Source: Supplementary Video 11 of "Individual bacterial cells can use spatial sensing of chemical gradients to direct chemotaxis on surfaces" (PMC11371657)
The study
The authors use microfluidic devices, cell tracking and a fluorescent reporter to ask how Pseudomonas aeruginosa cells, which move on surfaces by extending and retracting type IV pili (twitching), sense chemical gradients.

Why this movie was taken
It is one of 16 fields of view from three experiments in which cells attached to the surface of a Y-shaped flow device were exposed to a spatial gradient of succinate (0 to 2 mM), an attractant, whose direction was switched by 180° during imaging. The cells (ΔpilT::pilT-yfp) carry YFP fused to PilT, the pilus retraction motor; the YFP signal is shown in white/grey. Blue is false-coloured dye mixed into the succinate-containing medium. The arrow at the bottom points towards increasing succinate. Flow runs from top to bottom. YFP images were taken about every 2.5 min; the printed clock runs from 0.0 to 55.0 min. The movie pauses at some point, and cells may be labelled. Scale bar 10 µm.

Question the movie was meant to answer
How, if at all, does the distribution of PilT-YFP within individual cells, especially stationary ones, change over time relative to the direction of the succinate gradient?

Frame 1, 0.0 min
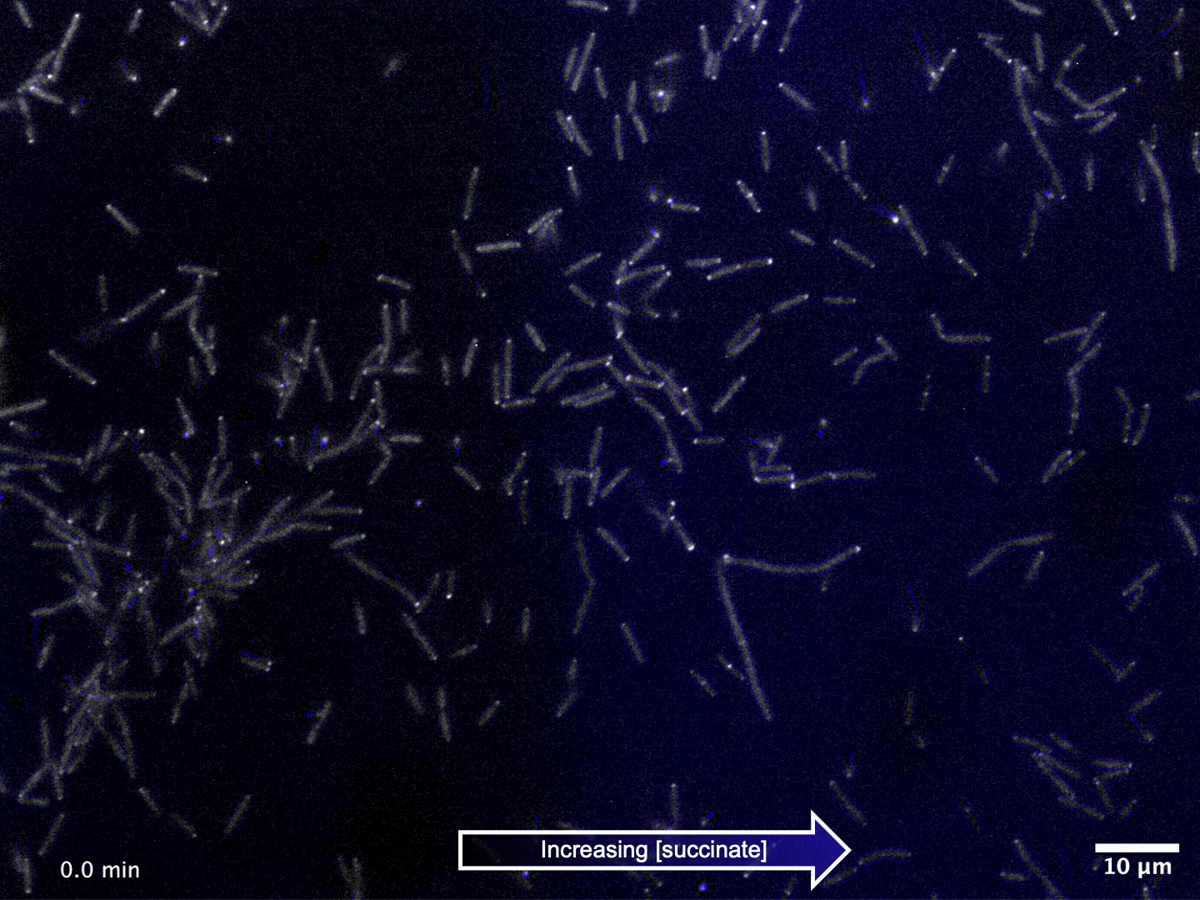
These Pseudomonas aeruginosa cells sit on a surface and crawl by twitching: pili extend from a cell pole, attach, and are pulled back in by the ATPase PilT, hauling the cell toward that pole. Pili working at the opposite pole reverse the cell, so where the motors gather helps set the direction of travel. In other work, the Pil-Chp chemosensory system controls pilus activity and biases reversals in chemoattractant gradients. The experiment asks whether a cell repositions PilT along its own body according to succinate direction. Stationary cells are the key test: a cell that does not travel meets little change in concentration over time while the gradient is steady, so a pole-specific response would point to comparison along its length.

At the start, succinate rises across the flow, as the dye confirms. PilT-YFP fills most rods dimly, with compact polar foci where motors concentrate, probably at pilus machines. Some cells have a focus at each pole, others one dominant pole, and many no clear focus. Cells lie in all orientations, singly or in clusters crowded on the low-succinate side, and a few are very long, probably filaments or undivided chains. No shared polarity toward succinate is obvious, and one frame cannot separate stationary from moving cells.

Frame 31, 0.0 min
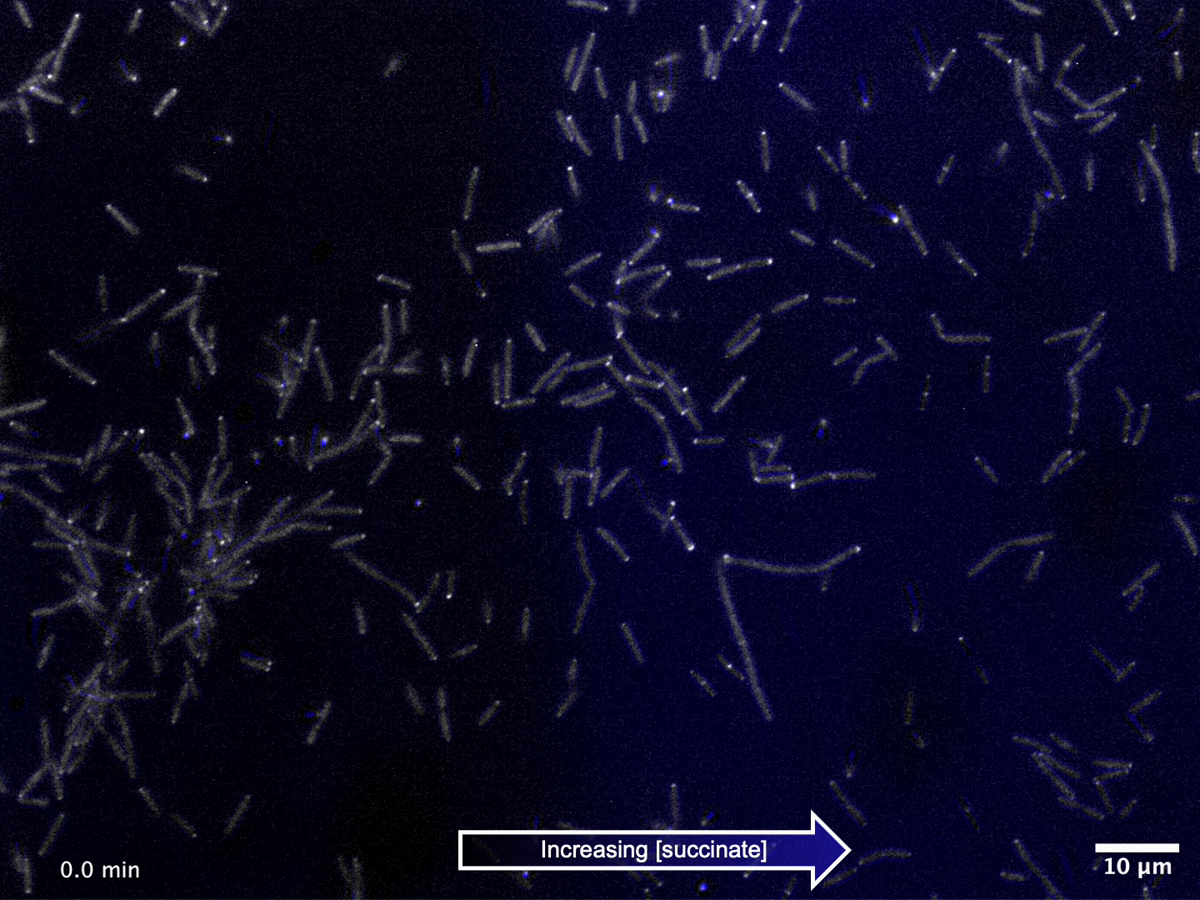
No biological time has passed: the clock still reads 0.0 min, and every cell, PilT-YFP focus and the succinate gradient are as before, so the movie is being held on its opening time point. The unchanged polar foci therefore say nothing yet about how long PilT stays at a pole, and the unmoved cells cannot yet be called stationary. The baseline stands: PilT sits at one pole, both or neither, with no obvious shared bias toward succinate. The test begins when the clock advances and a cell that stays in place either keeps its PilT pattern or shifts it between poles.

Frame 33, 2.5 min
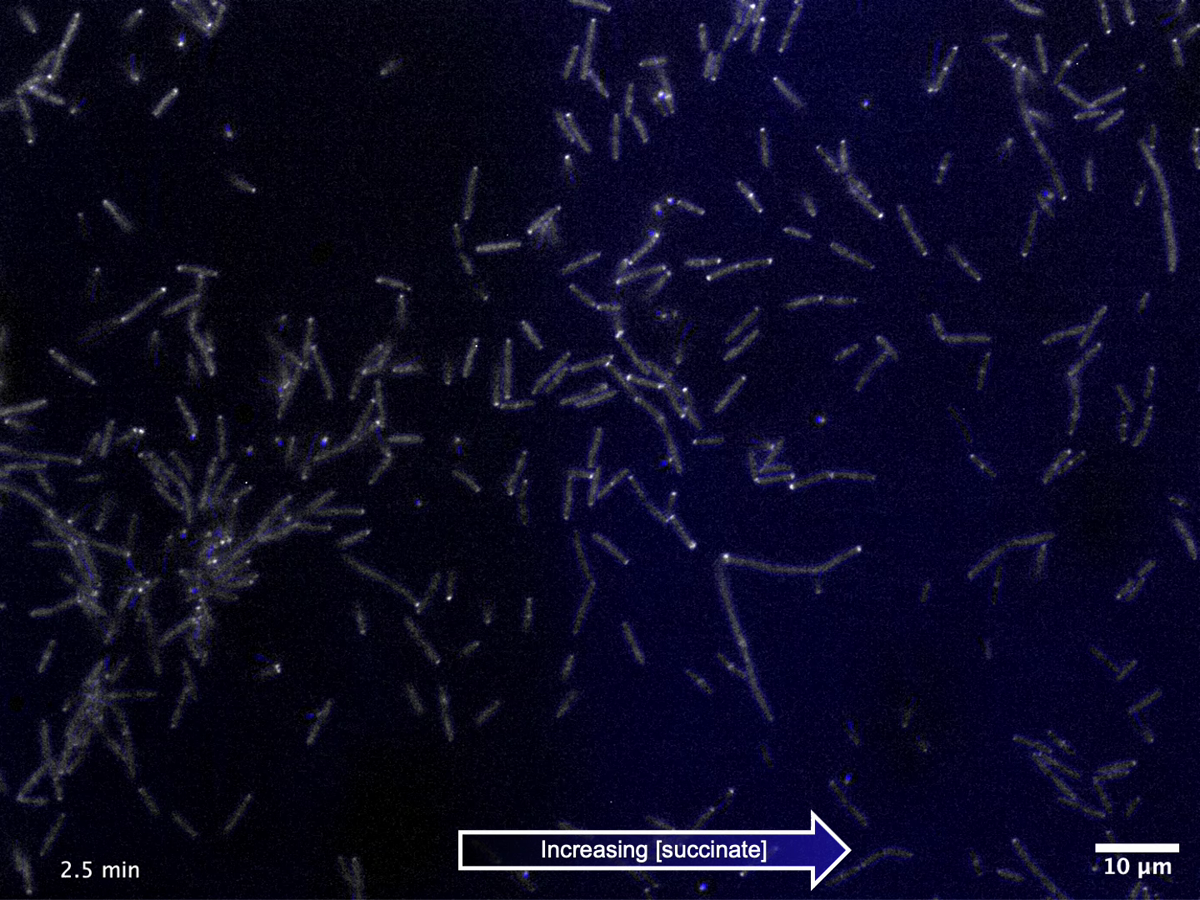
The clock is now running, and over 2.5 min twitching shows as uneven, local movement: most cells hold their place while a few creep, pivot or change neighbours. One rod in mid-field advances about 2 µm toward higher succinate and meets a neighbour end to end, while others nearby swing about one end, probably because pili pull while that end stays attached. A few cells appear, vanish or blur, so some are probably landing, detaching or tilting off the surface.

In cells that stay put, PilT-YFP is mostly stable. The long bent chain keeps its end foci, a rod pair near the centre keeps its bright poles, and one short rod keeps its mid-cell focus, perhaps a forming division site. PilT can therefore remain concentrated at a pole for minutes, although exchange of individual molecules would be invisible. The gradient has not reversed, and I see no collective shift of PilT toward succinate.

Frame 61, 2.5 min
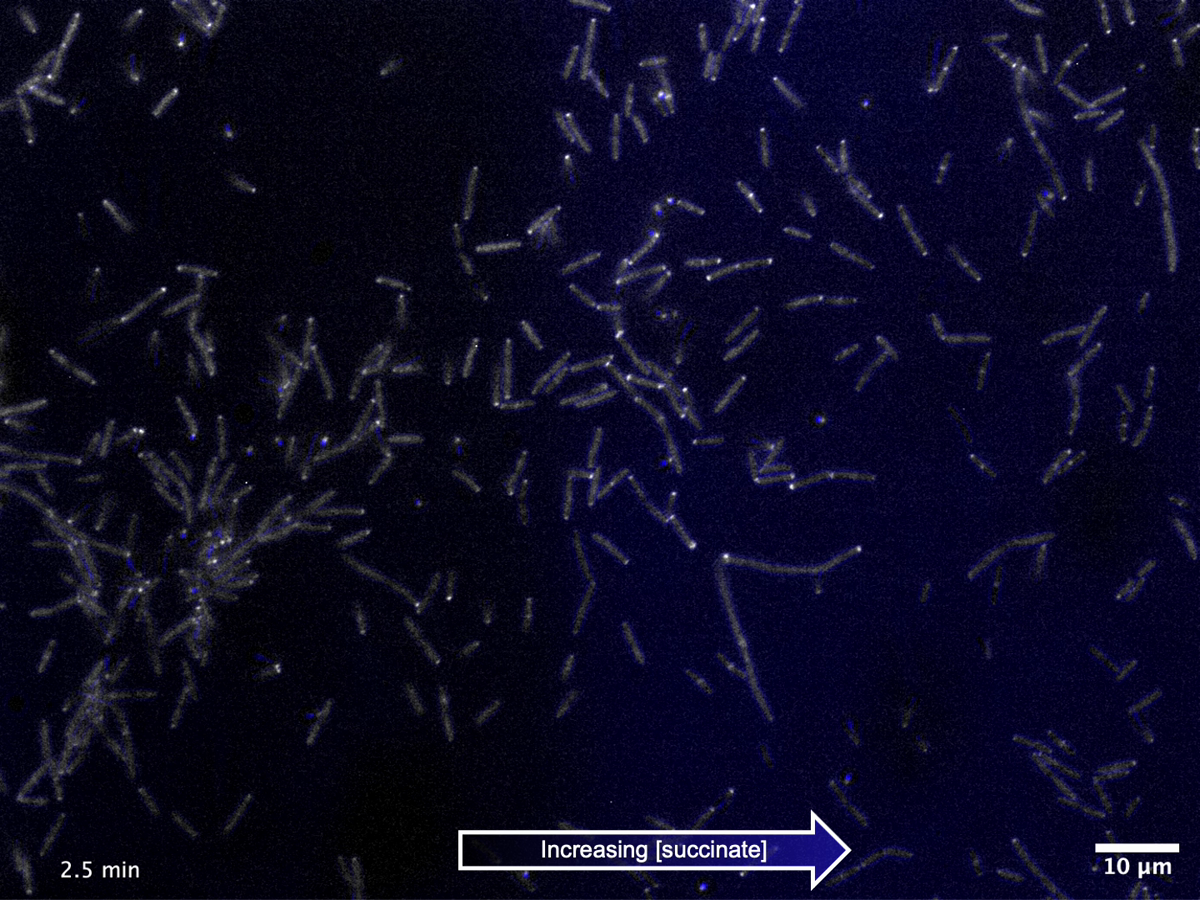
No further biological time has passed: the clock still reads 2.5 min, and every cell, PilT-YFP focus and the succinate gradient are as they were, so this is the same time point held on screen. The bright foci at the ends and bend of the long chain therefore add no new evidence that PilT stays at a pole, and no cell can be said to have stopped twitching. The evidence for stable polar PilT still rests on a single 2.5 min step. That is too short to tell lasting polarity from slow exchange between poles, and the gradient has yet to be switched.

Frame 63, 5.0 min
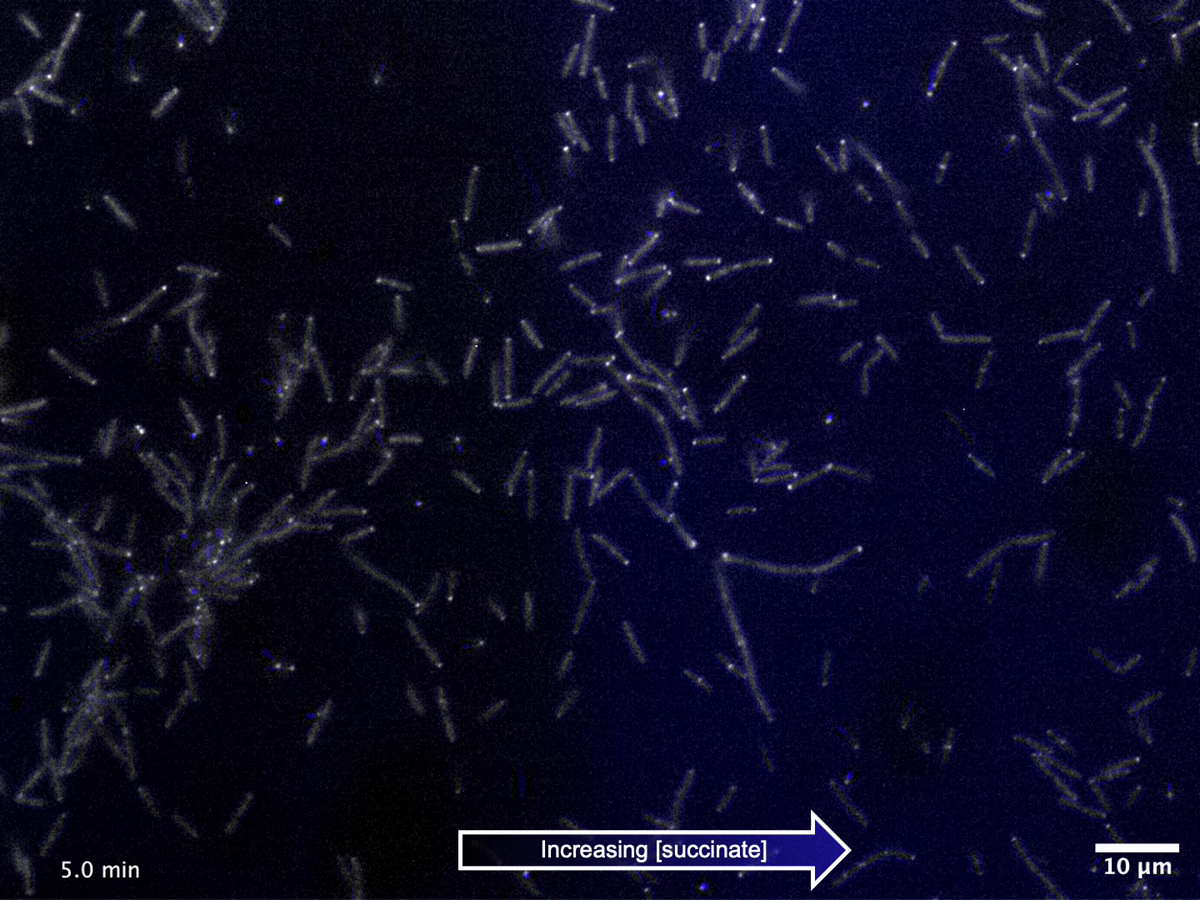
Twitching stays local and patchy, while PilT-YFP again holds its place in most cells that do not travel. The clearest case is a rod near mid-field with a focus at each end: over 2.5 min it neither moves nor loses either focus, so holding PilT at both poles seems compatible with staying put, perhaps because opposing pili balance. The bent chain also keeps its end foci.

Nearby, a rod slides about 1.5 µm toward higher succinate, overlapping its end-to-end neighbour, with a bright PilT focus at its leading pole. That fits retraction at the front, but one cell cannot establish chemotaxis. Near the V-shaped pair on the higher-succinate side, cells rearrange into a loose line. One rod has been replaced by two short rods end to end with a gap, probably separated daughters, although landing cells could look similar.

The gradient has not switched, and I see no shared PilT shift toward succinate.

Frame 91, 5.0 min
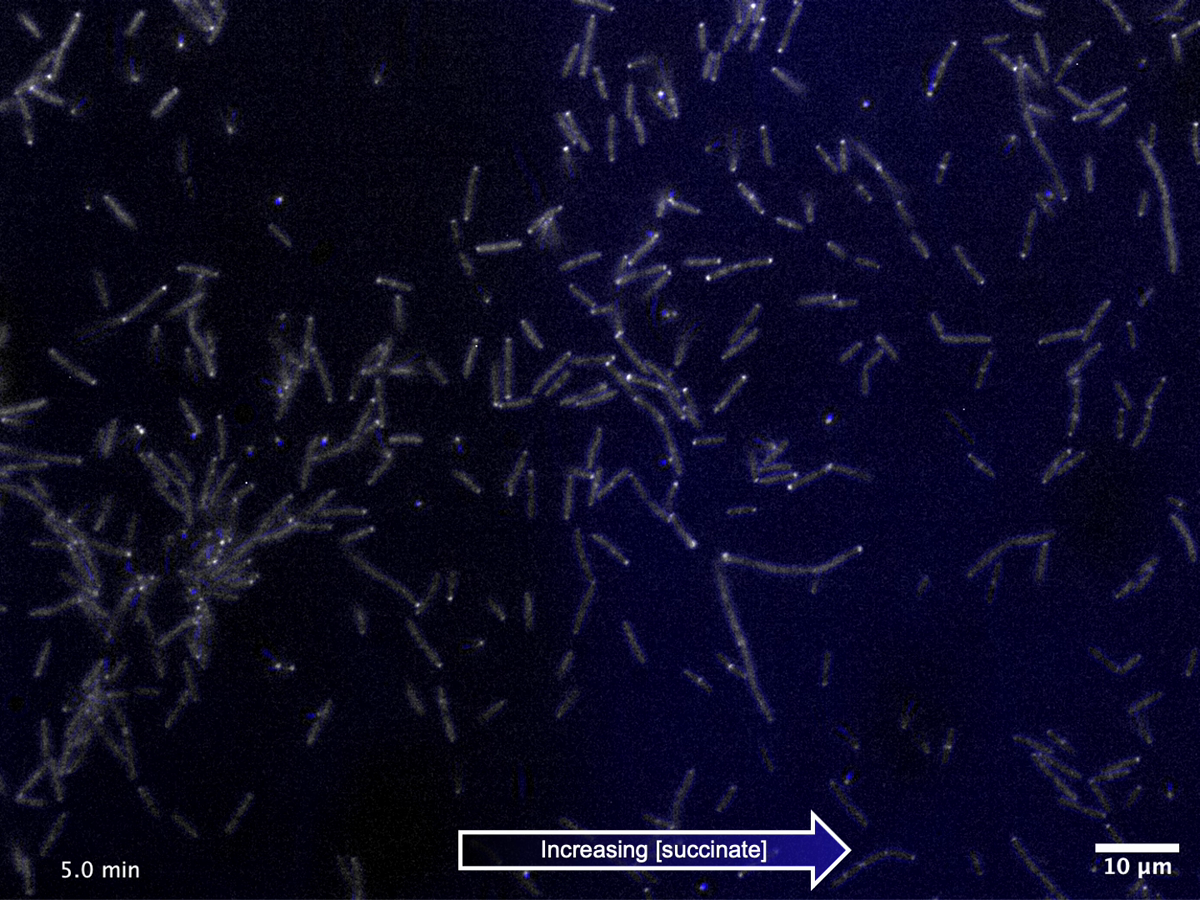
No biological time has passed: the clock still reads 5.0 min, and every cell and PilT-YFP focus is where it was, with succinate still rising in the same direction, so this is the same time point held on screen. The two-focus rod near mid-field and the bent chain with its bright ends therefore gain no further support for lasting polar PilT, and the rod that slid toward higher succinate cannot be said to have stopped.

The evidence still comes from two 2.5 min steps, in which most cells that stayed put kept their PilT pattern. That suggests PilT can stay concentrated at a pole for about 5 min under a steady gradient, but it cannot show whether PilT placement responds to gradient direction.

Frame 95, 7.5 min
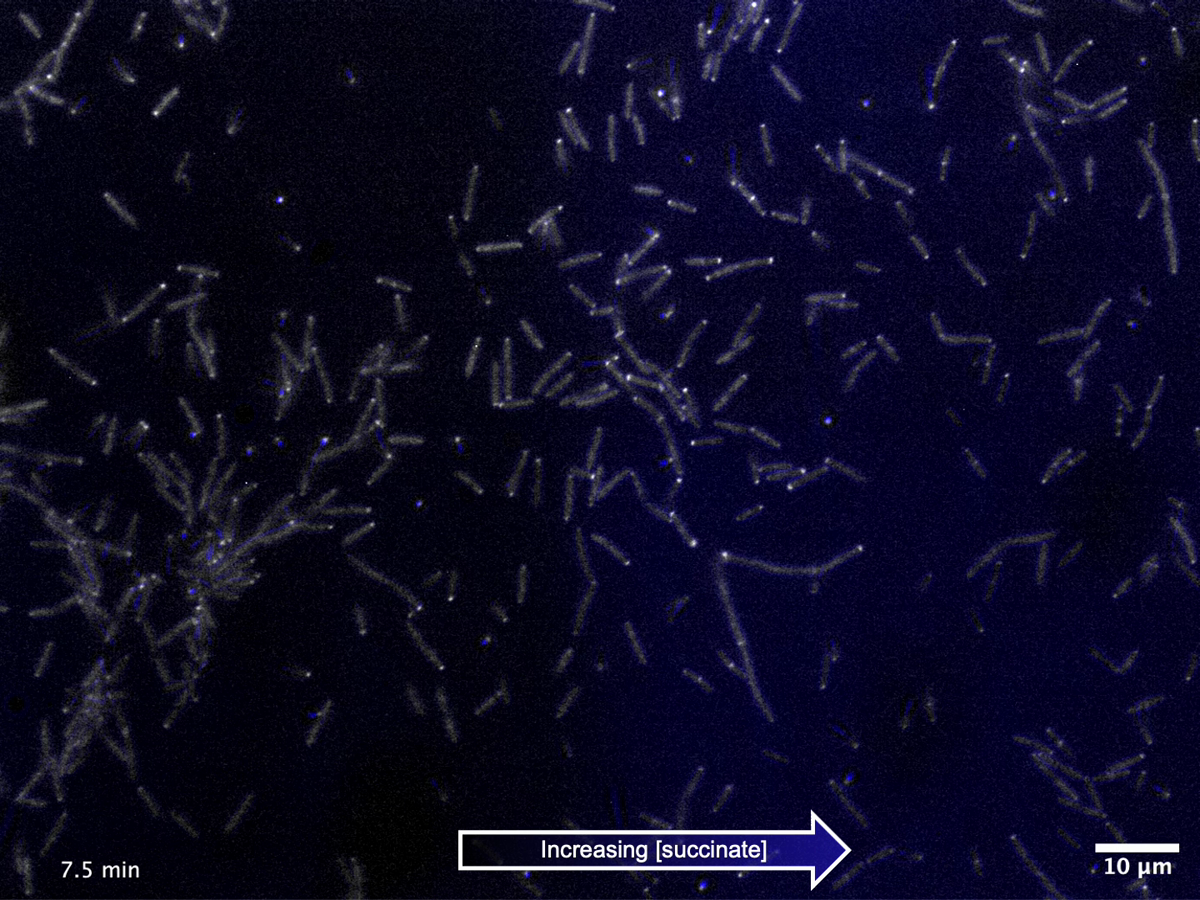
Cells that stay put show no convincing PilT redistribution, although some foci change brightness. In the stationary two-focus rod near mid-field the focus at the lower-succinate pole looks faint, but the opposite focus weakens by the same fraction, about a third, so the balance between its poles is unchanged. Parallel dimming fits a small focus change or fewer motors in both foci better than transfer from one pole to the other. Another stationary rod nearby loses brightness at its higher-succinate pole, so there is no agreed direction either.

The sliding rod advances a little over 1 µm more toward higher succinate, now lying beside its neighbour with PilT still bright at its leading pole. Its persistence supports sustained pulling by pili at the front.

Elsewhere attachment keeps changing: a blurred, tilted rod now lies flat, and two rods appear end to end beside a thinning cluster, having probably crawled out or landed. The gradient has not switched, and I see no collective PilT shift.

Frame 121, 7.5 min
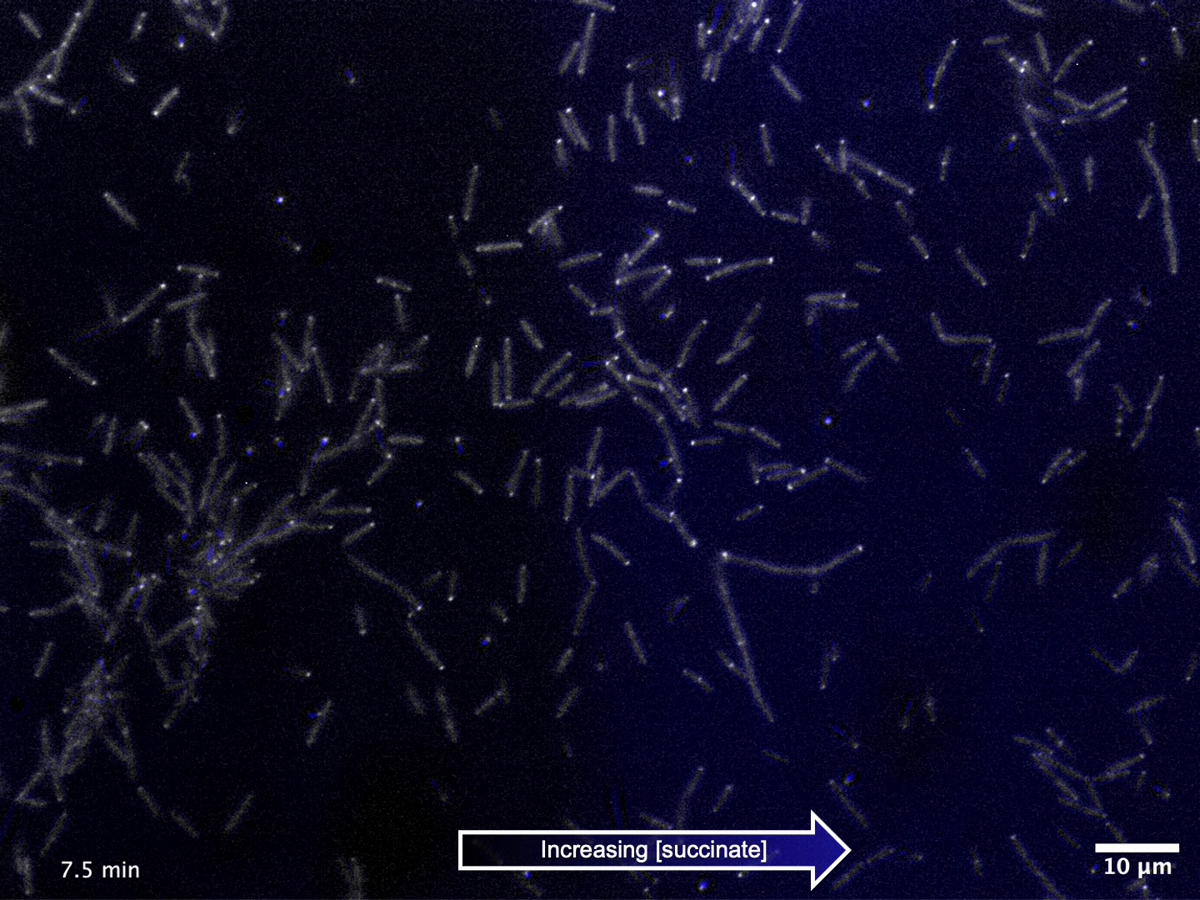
No biological time has passed: the clock still reads 7.5 min, and every cell, PilT-YFP focus and the succinate gradient is unchanged, so this is the same time point held on screen. The fainter foci of the stationary two-focus rod therefore gain no support as a lasting change, and the rod sliding beside its neighbour cannot be said to have stopped.

The evidence still comes from three 2.5 min steps in a gradient of one direction. Over these, most cells that stayed put kept PilT at the same pole or poles, and changes in focus brightness did not agree on a direction. Whether such dimming persists or recovers needs later time points, and only the reversed gradient can link any shift between poles to succinate.

